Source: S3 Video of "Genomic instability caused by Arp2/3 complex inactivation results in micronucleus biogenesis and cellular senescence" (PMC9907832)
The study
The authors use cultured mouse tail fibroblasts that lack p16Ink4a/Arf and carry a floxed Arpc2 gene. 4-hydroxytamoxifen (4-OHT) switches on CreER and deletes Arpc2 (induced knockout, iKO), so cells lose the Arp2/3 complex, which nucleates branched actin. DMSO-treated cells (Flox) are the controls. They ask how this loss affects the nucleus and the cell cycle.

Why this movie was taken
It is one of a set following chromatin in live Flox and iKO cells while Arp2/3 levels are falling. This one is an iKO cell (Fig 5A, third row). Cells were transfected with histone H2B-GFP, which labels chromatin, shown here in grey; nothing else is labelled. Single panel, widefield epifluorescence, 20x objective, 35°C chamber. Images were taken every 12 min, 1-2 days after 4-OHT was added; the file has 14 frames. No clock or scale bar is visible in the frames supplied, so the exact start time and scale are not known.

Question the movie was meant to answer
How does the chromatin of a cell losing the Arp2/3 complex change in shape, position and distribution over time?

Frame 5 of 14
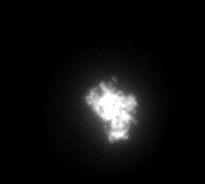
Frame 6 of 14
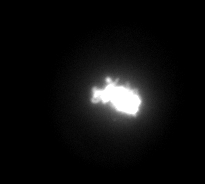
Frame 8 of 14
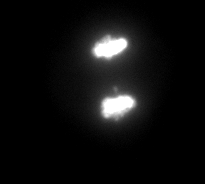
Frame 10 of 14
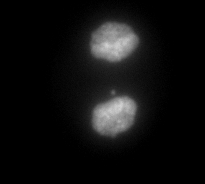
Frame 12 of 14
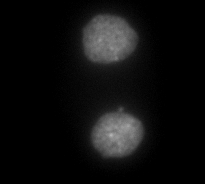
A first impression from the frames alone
The future micronucleus may already be a detached chromatin piece in prometaphase. Frames show a faint, slightly elongated piece at the edge of the chromosome mass in frame 5, much dimmer than neighbouring arms. Frame 6 has a bright knob on roughly that flank and a barely visible speck off the opposite flank. A similarly faint, elongated piece trails in frame 8 and rounds into the persistent dot. Known: acentric fragments bind no kinetochore microtubules and do not engage the spindle checkpoint. Inference: a fragment broken before or at mitotic entry would fit both the faintness and the onset of anaphase within 24 min of the scattered frame 6 arrangement. That would place the primary defect in interphase DNA breakage or repair, not in the spindle. The identity link is weak because the saturated plate in frame 7 hides the path. A merotelic chromatid, also invisible to the checkpoint, remains possible.

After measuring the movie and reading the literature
Loose chromatin seen before a micronucleus forms
In one of the six cells examined, a dim speck of chromatin sits just outside the chromosomes before they line up and a dot with a roughly similar amount of chromatin is later left outside one daughter nucleus, but the film loses the speck in between and cannot show that the two are the same piece or that it lacks a centromere.

When a cell divides with broken DNA, a piece without a centromere cannot be pulled by the spindle and may end outside the daughter nuclei as a micronucleus. The first reader suspected such a piece is already loose before the chromosomes line up. The decisive test, following the piece without a gap, cannot be run on this movie.

Both ends of the story are real. In frame 5 a dim, slightly elongated spot lies 7-8 pixels outside the chromosome mass (z about 18), but only a shallow dip separates it, so detachment is unproven. From frame 8 a trailing piece lies on the midzone side of the lower daughter and persists as a dot. Fitted signals overlap, 940-1,570 and 950-1,760 units, but each shifts nearly two-fold with fit radius. The dot is about half a percent of a daughter. By known mouse chromosome sizes this favours a fragment, or one of the smallest chromatids if the cell is tetraploid, as its large nucleus allows. This is inference.

The middle fails. The frame 6 knob is about four times too bright and the speck 6-10 times too weak. Planted spots of the right strength were all recovered 5-10 pixels from the mass in frames 6 and 7, but rarely within 2-3 pixels. No real one was found. An in-focus piece had joined the mass or was hidden against it, as an ordinary late chromosome would be.

The sequence repeats in 0 of 5 other movies. S5 (iKO) has a loose piece that vanishes, with no micronucleus marked in the paper. S6 (iKO) makes a micronucleus with no earlier loose piece found. Flox S2 has none where one would be seen. Flox S1 is too noisy for a strong negative and S4 cannot be tested. Two cells thus speak against a general rule, and nothing is claimed beyond this cell.

The proposed biology is already the authors'. Fig 5F shows detached gamma-H2AX spots in prometaphase and anaphase, Fig 6C fragments off the plate, and the text says broken fragments persist into micronuclei. Their letter calls them presumably acentric and hypothesises unrepaired S-phase damage, without excluding mitotic damage. Fig 5A marks this micronucleus only from anaphase. Live HeLa work with a centromere label already shows fragments re-forming micronuclei.

Verdict: the early piece is real, its identity with the micronucleus is undecided and rather unlikely, cause is untested, and the explanation is in the source. Centromere labelling with faster, unsaturated z-stacks would decide it.

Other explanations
A. About the frame 5 piece: an arm tip or late chromosome that joins the plate, unrelated to the micronucleus (about 0.7, the favoured side). For: shallow dip; nothing comparable free in frames 6-7; S5's loose piece vanishes with no micronucleus marked; ordinary projections score up to z 9. Against: far dimmer than neighbouring arms; signal overlaps that of the later dot.
B. About the micronucleus: merotelic or otherwise lagging whole chromatid (about 0.3). For: midzone side, invisible to the checkpoint. Against: small content, unless the cell is tetraploid and the chromatid among the smallest. Needs a centromere label.
C. Piece broken off or stretched in anaphase (about 0.15, counted within 'fragment'). For: trailing strands in Fig 7A iKO cells. Against: no bridge visible in frame 8, though 12 min sampling could miss one.
D. Frame 6 speck is the same piece (below 0.1): 6-10 times too weak, not blurred.
E. Frame 5 spot and later dot are noise (below 0.03): z up to 18; the later dot persists over seven frames.
The remaining 0.1 for the micronucleus is left for causes not listed.

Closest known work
PMC9907832 (source, opened in passages and figures): nearest. Same cells and same explanation, with fixed gamma-H2AX evidence; does not point to one live fragment from prometaphase onwards.
PMC6679434 (opened in passages): live HeLa cells with H2B-mCherry and CENP-B-GFP; kinetochore-negative fragments fail to reach the plate and re-form kinetochore-negative micronuclei. Same idea with the centromere marker missing here; most fragments come from existing micronuclei.
PMC10307639 (opened in passages): acentric fragments of pulverised micronuclear chromosomes cluster through mitosis and go to one daughter. Similar fate; different source and cells.
Abstract only: PMC9288427 (CIP2A-TOPBP1 tethers broken chromosomes in mitosis), PMC5242545 (acentromeric remnants in micronuclei after deficient licensing), PMC7886193 (acentrics can segregate without kinetochores in fly neuroblasts).
Left as new: only the unproven live link in one cell.

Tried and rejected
Linking by the frame 6 speck: rejected on content. Linking by the knob: about four times too bright, though it could overlap the piece. Search for a micronucleus before mitosis (frames 1-4): uninformative, because nuclear texture outside the threshold mask scored up to z 6.7. First plotting run failed (redone as 14); first detector run gave no output (replaced by 33). In a check frames 10-14 the mask swallowed the dot; a check used a higher threshold and recovered it in frames 10-13, weakly in 14. S4 could not be tested. The S5 frame 5 spot at (110,129), intensity 245, looks like a hot pixel and was ignored.

